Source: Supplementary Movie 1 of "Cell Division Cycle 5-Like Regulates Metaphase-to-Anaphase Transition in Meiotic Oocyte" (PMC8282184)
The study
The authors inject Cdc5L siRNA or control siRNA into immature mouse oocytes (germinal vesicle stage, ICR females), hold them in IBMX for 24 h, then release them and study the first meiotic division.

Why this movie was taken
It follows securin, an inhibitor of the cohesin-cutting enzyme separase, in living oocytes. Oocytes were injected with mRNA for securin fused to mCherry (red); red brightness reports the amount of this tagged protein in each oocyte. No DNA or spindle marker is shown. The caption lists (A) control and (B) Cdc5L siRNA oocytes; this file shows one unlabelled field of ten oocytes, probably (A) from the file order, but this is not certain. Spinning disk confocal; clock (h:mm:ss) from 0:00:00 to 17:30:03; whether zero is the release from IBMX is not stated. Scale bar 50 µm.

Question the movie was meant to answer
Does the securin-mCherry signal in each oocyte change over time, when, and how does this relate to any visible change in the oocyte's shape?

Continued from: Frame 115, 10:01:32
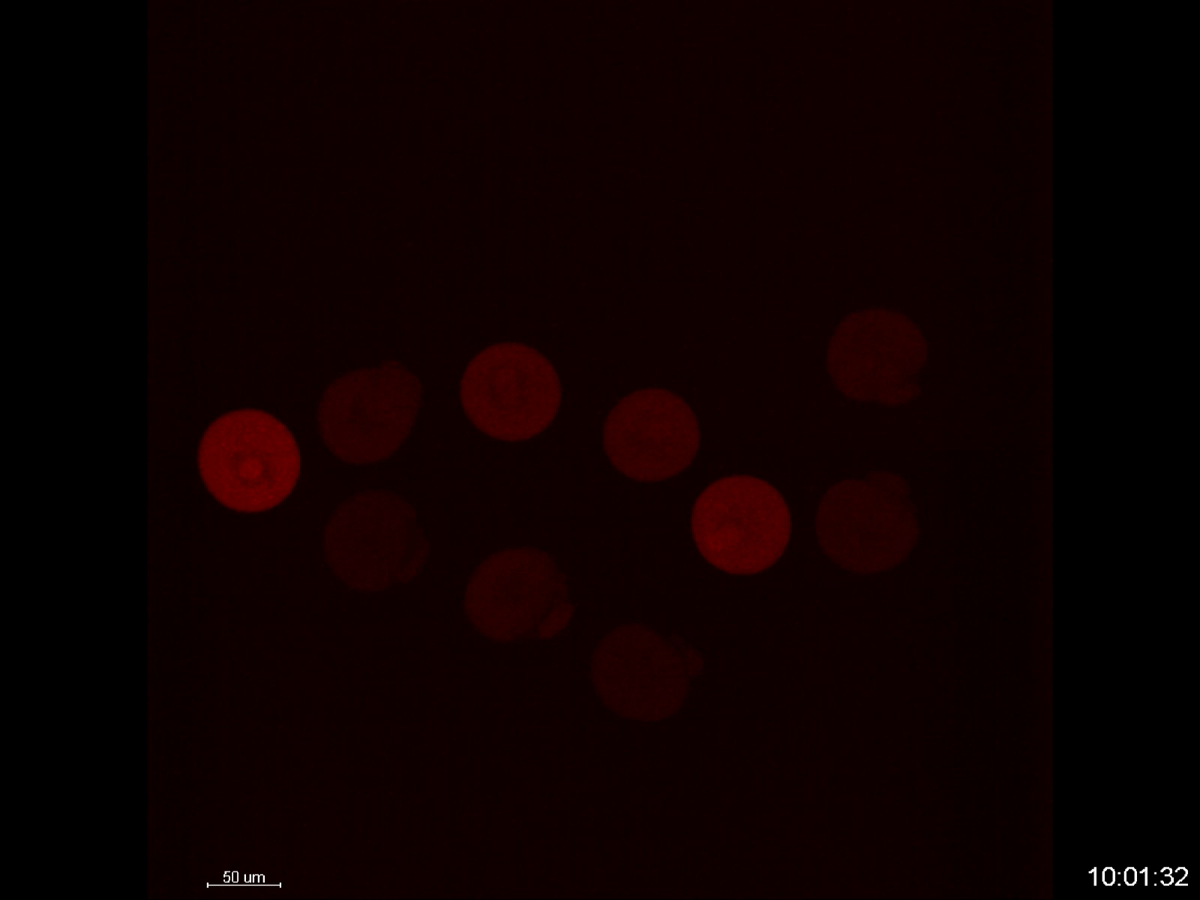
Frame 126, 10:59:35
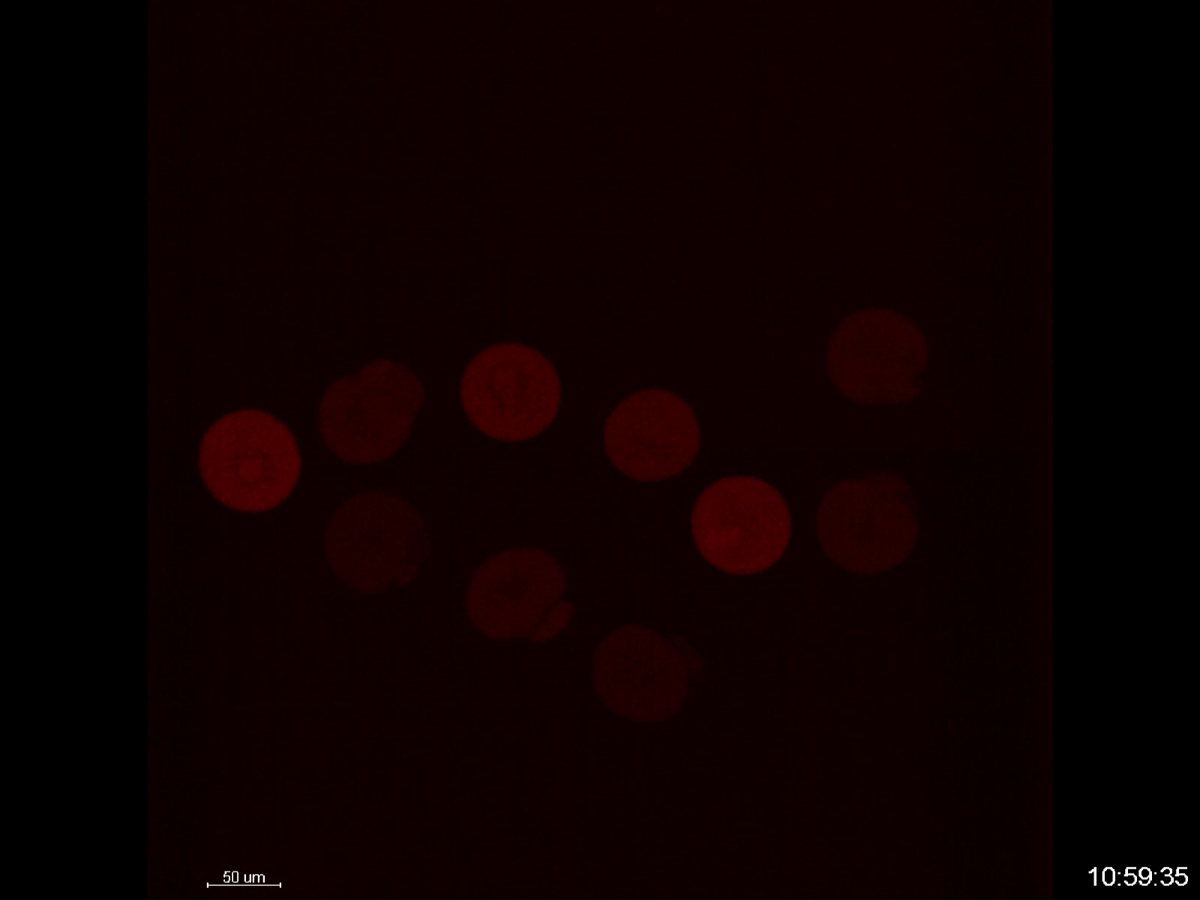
Two more of the still-round oocytes are now destroying securin quickly, and the slowest of the four dividing cells is catching up. The second strong expresser, which started to fall in the previous half hour, loses another third or so of its securin-mCherry and its rimmed centre loses contrast. The slanted-band cell falls by about a sixth, with its band still near the cortex. The already depleted cells hardly change, so uniform bleaching is unlikely, and APC/C-Cdc20 is probably now outpacing synthesis in both. The initially weak oocyte between the bright ones is the exception: it keeps about nine-tenths of its starting securin and a rimmed centre, as if APC/C-Cdc20 were still held in check.

In the formerly moderately bright upper cell, the swollen shoulder becomes a rounded lobe with a clear notch, as expected when an actomyosin ring starts to constrict under the bulge. The lobe emerges along the direction in which its oval centre had pointed, as it should if that oval was the spindle. The lower-row cell's bud is now separated by a sharper cleft and lies flattened against the oocyte. The far-end and lowest cells keep their buds, faint but still set off by clefts.

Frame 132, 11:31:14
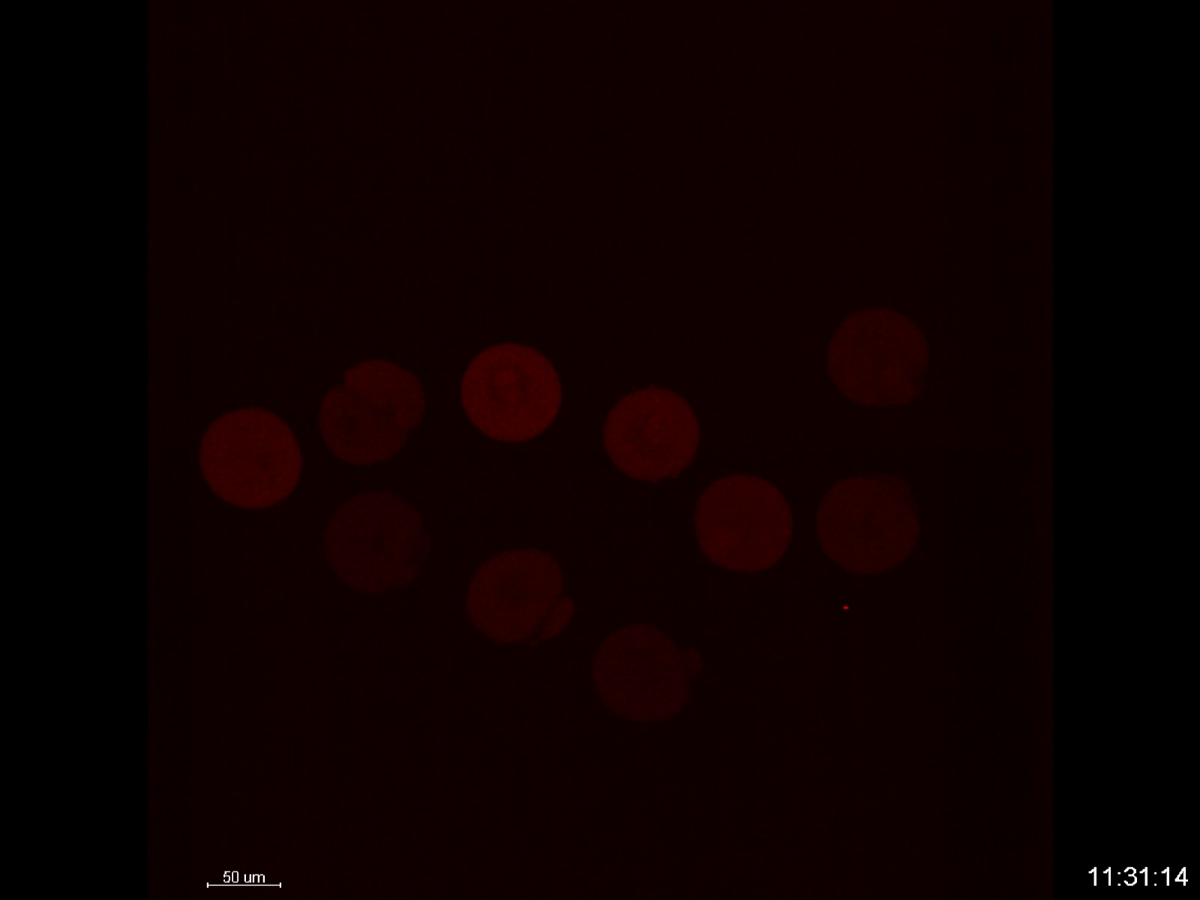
Securin destruction is now running strongly in the slanted-band cell and the second strong expresser. The slanted-band oocyte beside the first divider loses over two-fifths of its remaining securin-mCherry, and the strong expresser at the opposite end of the group about a third, spread over at least two successive half-hourly steps. The strong expresser's rimmed centre disappears, while the slanted-band cell keeps a distinct bright zone about 20 µm off-centre, near the cortex. The initially weak oocyte that still holds most of its securin is now the brightest of all, only because the others have fallen; it loses a few per cent and keeps its rimmed centre. APC/C-Cdc20 has probably become active in the first two cells but not in that one.

The oocyte that fell around 9:00 holds a low level without a polar body after more than two hours, so securin loss and visible division are not tied by a fixed delay. Its section is about a tenth smaller than at the start and small nubs now roughen its edge, so an out-of-plane division or cortical contraction is possible; remaining cyclin B1-Cdk1 could also still restrain its separase.

The upper cell's lobe is set off by deeper notches on both flanks, as expected if its actomyosin ring keeps tightening. The lowest cell's bud stands out more clearly.

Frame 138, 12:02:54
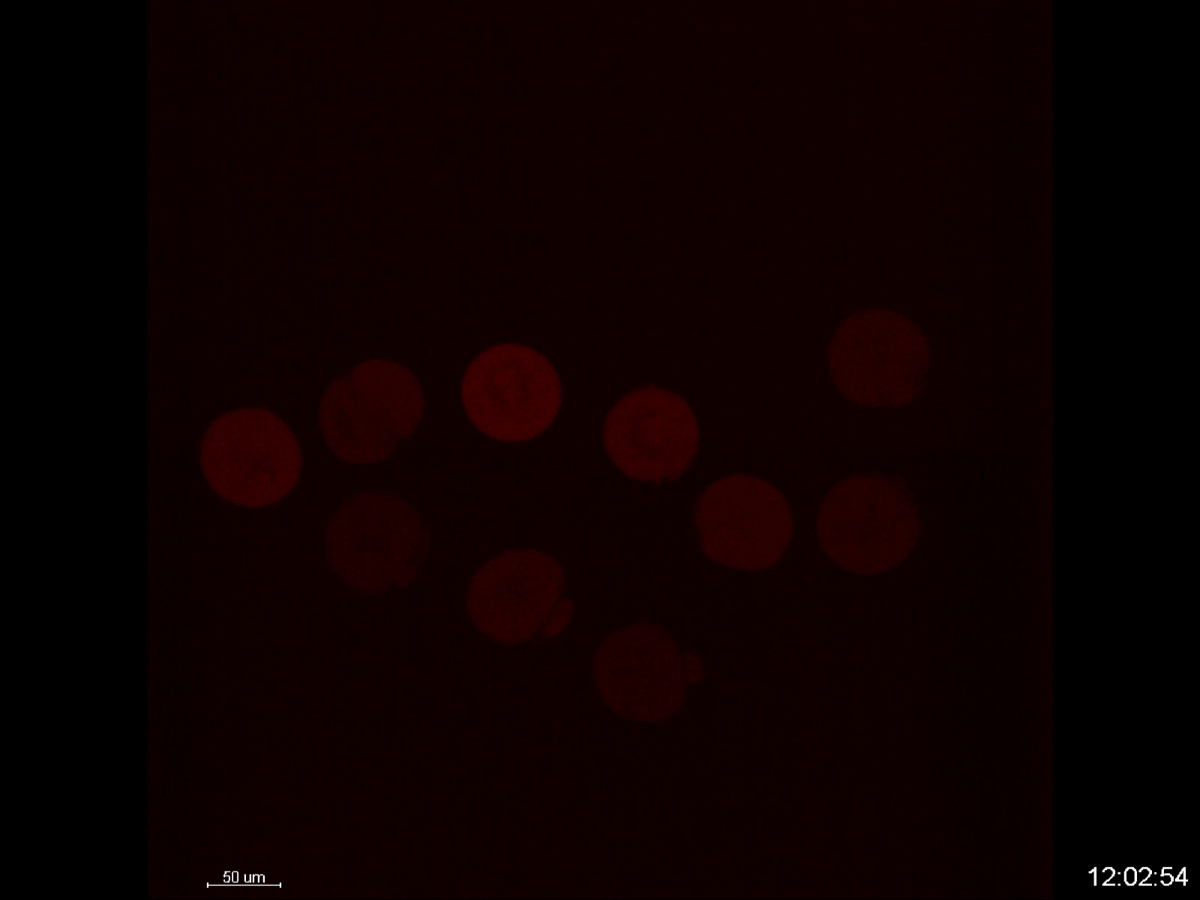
The slanted-band oocyte beside the first divider may now be leaving the round state, about an hour after losing half of its securin. By the end, the cortex next to its off-centre bright zone is flattened and slightly angular over a wide arc, and the zone itself is losing contrast. Deformation on the very side to which the presumed spindle had moved is what an early anaphase cortical change would look like. No bud or clear notch is present yet, so this remains a probable reading.

Securin otherwise falls only slightly. The strong expresser at the far end of the group dims a little, and the initially weak oocyte that is now the brightest is nearly steady; both remain round. The oocyte that fell around 9:00 is also without a polar body, with small nubs at its edge. Its securin-rich centre and dim rim are clearer again, so the earlier fading probably reflected focus or spindle tilt rather than loss of the structure.

Among the dividing cells, the upper cell's large lobe keeps a notch on each flank, consistent with a furrow that has cut in, while the lower-row and lowest cells' buds look rounder and more compact. Their oocytes show no clear securin recovery.

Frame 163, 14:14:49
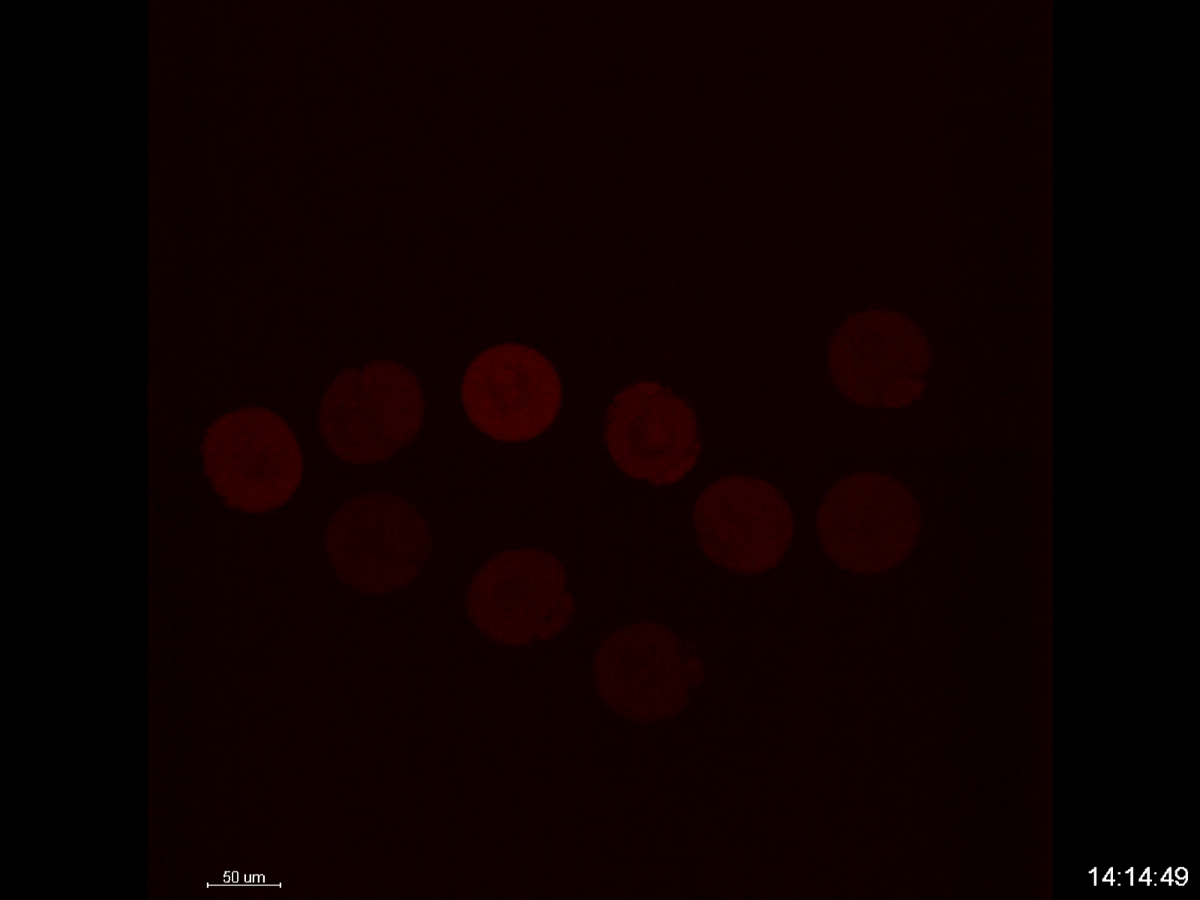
The late-falling oocytes are now changing shape. In the slanted-band cell, the flattened cortex develops a deep, narrow notch between about 12:34 and 13:00 that sets off a small cap, on the side to which its securin-rich band had moved. This is probably a seventh polar body, caught partly out of the optical section; the cap then fades and the outline smooths again by about 14:00, more likely from leaving focus than from regressing.

The initially brightest oocyte becomes lumpy on several sides from about 12:45, while its securin-rich centre stays near the middle. Its section regrows toward its original size after the earlier shrinkage. Polar body extrusion normally deforms the cortex mainly over an off-centre spindle, so this suggests widespread cortical contraction or blebbing, perhaps a disordered division attempt or cell stress. The far-end strong expresser elongates and ends with a small irregular protrusion, again after securin loss. The initially weak oocyte stays round with its rimmed centre and nearly steady securin.

In the upper cell the lobe's side notch becomes shallow, but the lobe remains a large, brighter compartment with a clear boundary, so rotation or focus is likelier than regression. The first divider's polar body is not visible, probably out of focus. No depleted cell clearly regains securin.

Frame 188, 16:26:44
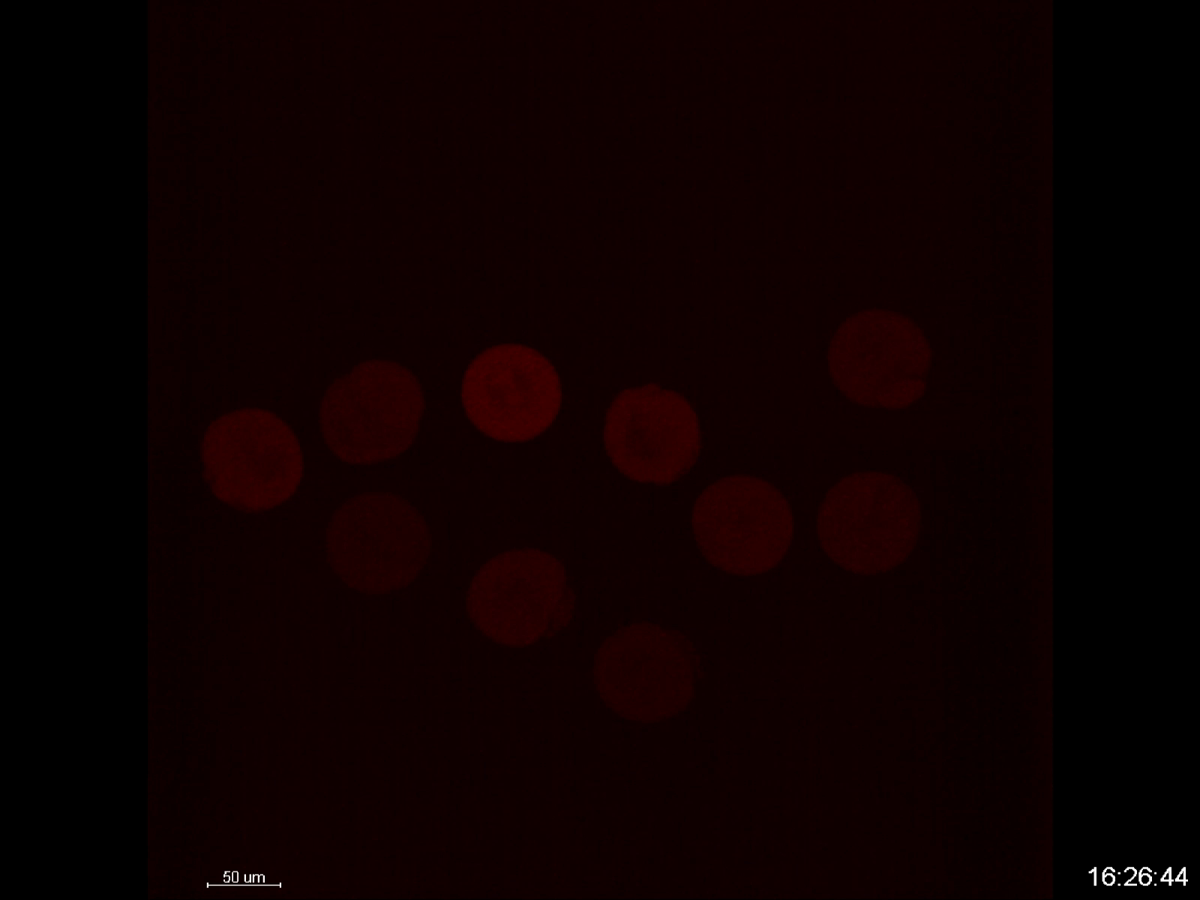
Most oocytes have settled at low securin, and shape change in the two strong expressers subsides without a visible polar body. The far-end strong expresser's protrusion first becomes better defined, with a small notch beside it at about 15:00-15:30, then sinks back until the outline is nearly smooth. This could be a transient cortical contraction, a furrow that regressed, or a polar body leaving the plane. The middle of that cell is now dim where its securin-rich centre used to be. The lumpy oocyte also smooths, leaving a small bump on one side, and its securin-rich centre gives way to a dim middle. Its spindle region may have dispersed or left focus, while the cortex relaxes.

The initially weak oocyte, now the brightest, stays round and steady, so its destruction and synthesis look balanced or both slow. In the upper cell the outline notch is shallow, yet the large lobe stays visible as a brighter compartment, and toward the end a thin dark line marks its boundary, so its furrow has probably persisted. The lowest cell's bud fades and the lower-row bud blends into its oocyte, most likely through a shared focus drift. The second divider keeps its polar body and cleft. No depleted cell regains securin.

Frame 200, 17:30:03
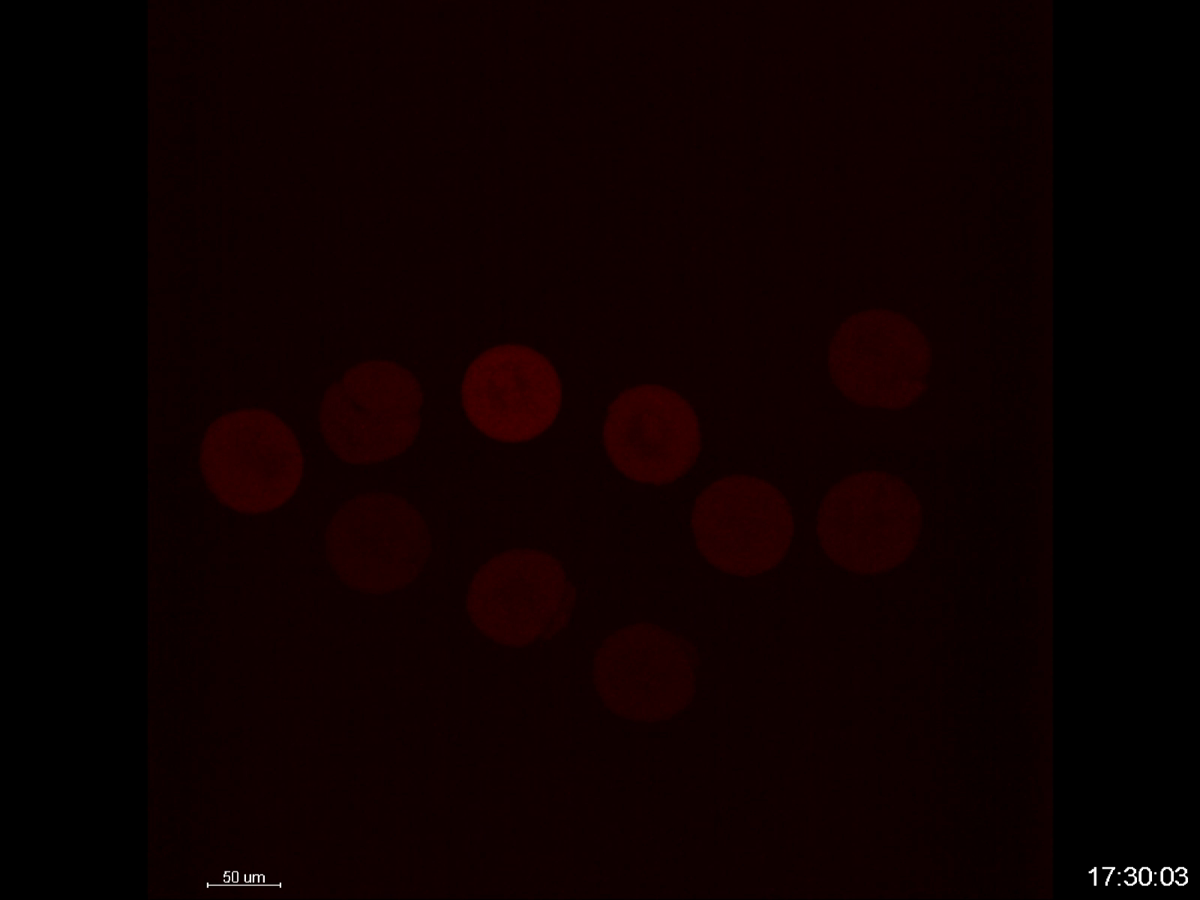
The oocytes end the recording with little further securin loss: levels stay low and nearly steady in most, the far-end strong expresser dims slightly, and none reaccumulates it. In the upper cell a dark indentation now cuts well in beside the large lobe, which confirms a persistent furrow moving in and out of focus. The second divider's cleft fades, probably also from focus. The lumpy oocyte loses its last bump and is round with a dim centre, as if cortical contraction had relaxed.

Across the movie, six oocytes formed clear buds or lobes after their securin had fallen, and the slanted-band cell probably formed a seventh, seen only partly in the plane. These seven began weak or moderate. The two that began brightest lost about four-fifths of their securin, became irregular, and showed no clear polar body. The tenth, which began weak, kept about 87% of its securin, stayed round and retains its rimmed centre. So a deep securin fall precedes every visible division but does not guarantee one. A very high dose may leave enough tagged securin to hold back separase, since oocytes that cannot clear excess securin often fail to divide (PMC8280194), but persistent cyclin B1-Cdk1, spindle defects or an out-of-plane polar body remain possible.

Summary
Securin, with cyclin B1-Cdk1, restrains separase until APC/C-Cdc20 destroys both; separase then releases homologues and the oocyte buds a polar body. All ten oocytes begin round and lose about 10% or less of their securin-mCherry in the first four hours. One then falls steeply from about 4:00-4:30, bulges by 6:04 and has a bud by 6:30. A second falls from about 6:00 and has a bud by 8:00. Four more fall mainly between 7:30 and 9:30 and change shape from about 9:00. A seventh, with a securin-rich band that moves from about 10 to 20 µm off-centre, falls mainly between 9:30 and 12:00, then flattens on that side and shows a notched cap at 12:34-13:00, probably a polar body partly out of plane.

The two initially brightest oocytes also lose about four-fifths of their securin, mainly around 8:00-9:30 and 9:30-11:30, and later become irregular without a clear polar body. One initially weak oocyte keeps about 87% and stays round. It ends as the brightest only because the others fell. No oocyte clearly regains securin, including the first divider, which stays near 30% of its start.

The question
The movie answers most of it. Securin falls deeply, by half to four-fifths, in nine of ten oocytes, asynchronously between about 4:00 and 12:00, and the fall precedes every visible shape change. The order is clearest in the first divider: 89% of its start at 3:57:27, 57% at 5:00:46, still round at 5:58:49, budding by 6:30:28. Its fall leads the bulge by about 1.5-2 h, and the second divider's by a similar time, close to the interval of over 2 h between the start of securin destruction and separase activation reported in mouse oocytes (PMC8280194). The picture renews only about every half hour, so finer timing is not available. Bleaching cannot explain the falls, since one oocyte in this field loses only 13%. In the companion field, also unlabelled, eight oocytes stay round and only one loses most of its securin, so this field is probably the control. Securin loss alone does not predict a visible polar body. Anaphase, completed abscission, separase activity and Cdc5L's role are not shown directly.

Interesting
1. One initially weak oocyte holds nearly all its securin for 17.5 h and keeps a rimmed, securin-rich centre. Its spindle checkpoint may have kept APC/C-Cdc20 low, or both synthesis and destruction may be slow. I am confident of the plateau, not the cause. Mps1 inhibition, with chromosomes and Mad2 imaged, would test this.

2. The two initially brightest oocytes lose most of their securin, then contract or bulge irregularly and round up again. A high dose may leave enough securin to restrain separase, or persistent cyclin B1-Cdk1 or spindle defects may uncouple securin loss from cytokinesis. I am moderately sure, since a polar body could lie out of plane. Z-stacks with a separase sensor, cyclin B1 and spindle markers would tell.

3. One divider forms an unusually large lobe, plain at 10:59 and still cleft at 17:30; its presumed spindle zone was still near the centre at 7:28. The slanted-band cell's spindle zone moved toward the cortex, and its cap is small. In other mouse oocytes, anaphase at the centre without later migration gives near-symmetric cleavage (PMC6168559), so poor spindle migration could cause the lobe. I am confident of the lobe, less of the cause. Tubulin, chromosome and actin imaging would test it.

